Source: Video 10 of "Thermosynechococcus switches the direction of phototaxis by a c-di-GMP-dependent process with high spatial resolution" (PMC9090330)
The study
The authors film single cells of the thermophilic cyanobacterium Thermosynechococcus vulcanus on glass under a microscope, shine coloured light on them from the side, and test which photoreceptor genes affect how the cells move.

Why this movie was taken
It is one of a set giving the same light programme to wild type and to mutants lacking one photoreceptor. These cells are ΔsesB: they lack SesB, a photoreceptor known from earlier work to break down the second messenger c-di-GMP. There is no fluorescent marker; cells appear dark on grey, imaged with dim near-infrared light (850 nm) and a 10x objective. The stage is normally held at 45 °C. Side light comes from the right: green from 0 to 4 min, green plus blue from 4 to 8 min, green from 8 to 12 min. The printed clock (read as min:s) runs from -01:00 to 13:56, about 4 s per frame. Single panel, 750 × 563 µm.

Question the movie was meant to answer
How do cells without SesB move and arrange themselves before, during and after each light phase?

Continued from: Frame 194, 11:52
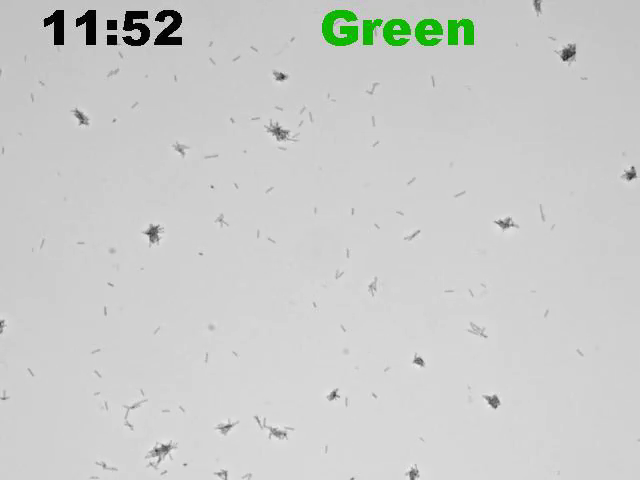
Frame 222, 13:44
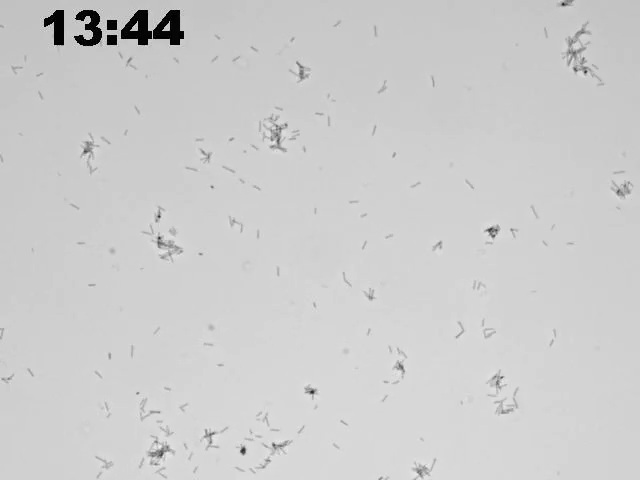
The ΔsesB cells almost stop crawling soon after green ends at 12:00, then slowly start again without a shared direction. Late in green more than half of the followable rods and groups were on the move; by 12:20–12:55 fewer than one in ten are, while fixed specks stay put. Three groups on the side away from the lamp gain about 15–25 µm lampward, mostly by 12:16, and then stall. From about 12:50 movement returns, to near half by 13:44, with equal numbers going each way. Losing side light thus first quiets pilus pulling itself and only later leaves it running unsteered. Wild-type cells do the same in the matching movie, so this is not due to the missing SesB. Cells crawled freely before green, so darkness alone does not prevent motility; the sudden loss of photosynthetic energy or of a light signal may cause the pause.

Clusters loosen widely, mostly after 12:28. The central group spreads into separate rods, the one nearest the lamp opens into a branched network, two others divide, and the long chain breaks after 13:24. Loosening begins while few groups travel, so easing adhesion, perhaps from low c-di-GMP, probably contributes; undirected pulling may finish it. A few small knots stay compact.

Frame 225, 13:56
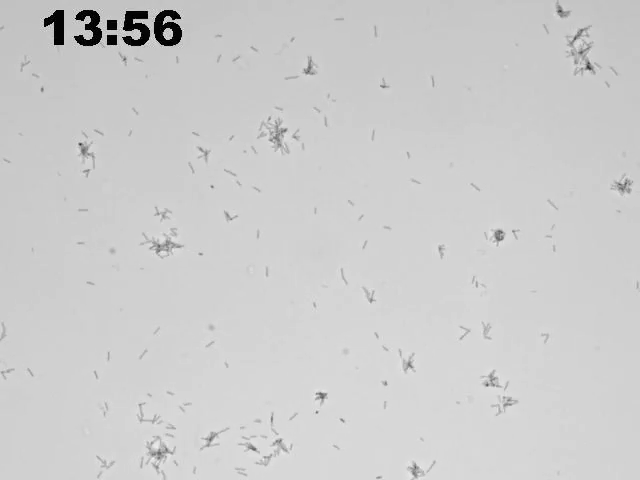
The ΔsesB cells are crawling again with no shared direction nearly two minutes after green ended, so the motors have recovered from their pause while steering stays off. About half of the followable rods and groups move, close to the share late in green but still below that before any side light. One rod on the lamp side of the field covers about 20 µm lampward in 12 s, as fast as the phototactic runs, and another about 17 µm, but a third steadily retreats about 12 µm. Several clusters shift only 5–12 µm either way and most large ones hold their places, beside fixed faint spots. Light direction, rather than pilus power, is probably what is missing by now.

Contacts still form and break in the dark. One of the remaining compact knots opens within 4 s, a closed loop of rods unfolds, and a cluster sheds a rod. Yet two neighbouring pairs join into Vs, one then shrinking to a dark dot, and another small group tightens. Such quick, opposite changes suit shifting pilus tension better than c-di-GMP loss alone. A single rod also appears to tip upright at the end, so standing needs no visible side light.

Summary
*T. vulcanus* cells crawl on glass, known from other work to use type IV pili, and steer by biasing which pili pull. Without SesB, the cells crawled in mixed directions before light and had begun to gather into bundles. Green first drove them away from the lamp, from about 00:28 to 01:12; only from about 01:48 did they turn lampward, clearly so by 02:44. Added blue halted them by about 04:30 and reversed them by 04:56. They retreated at about 1 µm/s, up to 1.8 µm/s, throughout blue while contracting and fusing into dark knots. After blue ended, retreat lasted about 100 s, direction was lost just after 09:40, and attraction to green returned between 10:08 and 10:44, holding until 12:00. When side light ended, movement almost stopped for over half a minute (12:20–12:55), then resumed without direction while many clusters opened.

SesA-made c-di-GMP probably set the backward state, and other enzymes, most likely SesC, probably cleared it. The matching mutant movies fit this: ΔsesA cells do not reverse in blue, and ΔsesC cells retreat in green as well. c-di-GMP was not measured. Clusters gathered, fused and split throughout, so adhesion and pilus tension between neighbours also shape the arrangement.

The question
The movie clearly answers how these cells move: undirected before light, briefly away and then lampward in green (02:44), away in green plus blue (06:28–07:56), lampward again after a lag (10:44–11:52), then nearly still, and finally crawling without a shared direction (13:44–13:56). SesB is therefore not essential for either direction or for switching between them. It does seem to speed the return to lampward movement: wild-type cells in the matching movie go lampward within about 36 s of green, with no backward run, and recover after blue about a minute sooner. This rests on one movie of each strain.

Arrangement is answered partly. Scattered rods (-01:00) became compact knots, prominent at 07:12 and 08:52, then looser networks and more separate rods by 13:56. Gathering began before green and sped up after it; focus, standing cells and traffic across the field edges complicate counting. Wild-type cells also form clusters in blue and loosen afterwards, but start at a different density, so the effect of SesB on clustering stays open.

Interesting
1. Direction outlasts blue: ΔsesB cells retreated for about 100 s under green alone, and they also retreated when green first came on. Slow c-di-GMP clearance without SesB would explain both; slow pilus resetting remains possible. The lag is clear, its cause uncertain. Test: a c-di-GMP biosensor with varied blue pulses, in wild type, ΔsesB and ΔsesC.

2. Loss of side light pauses crawling itself, in wild type too, although cells crawl well before any side light. A drop in photosynthetic energy or a light-off signal could do this. The pause is certain, its cause a guess. Test: stop photosynthetic electron flow during green, or dim the light stepwise, while following pili directly.

3. Rods travel at any angle to the light and apparently tip upright briefly. From other work, this species can pull from both poles at once to move sideways, and rod-shaped cyanobacteria can walk on one pole with less directional persistence (PMC12288463). Lack of alignment is clear; standing is likely, its use unknown. Test: three-dimensional, high-magnification imaging, comparing turns after standing with turns in cells lying flat.

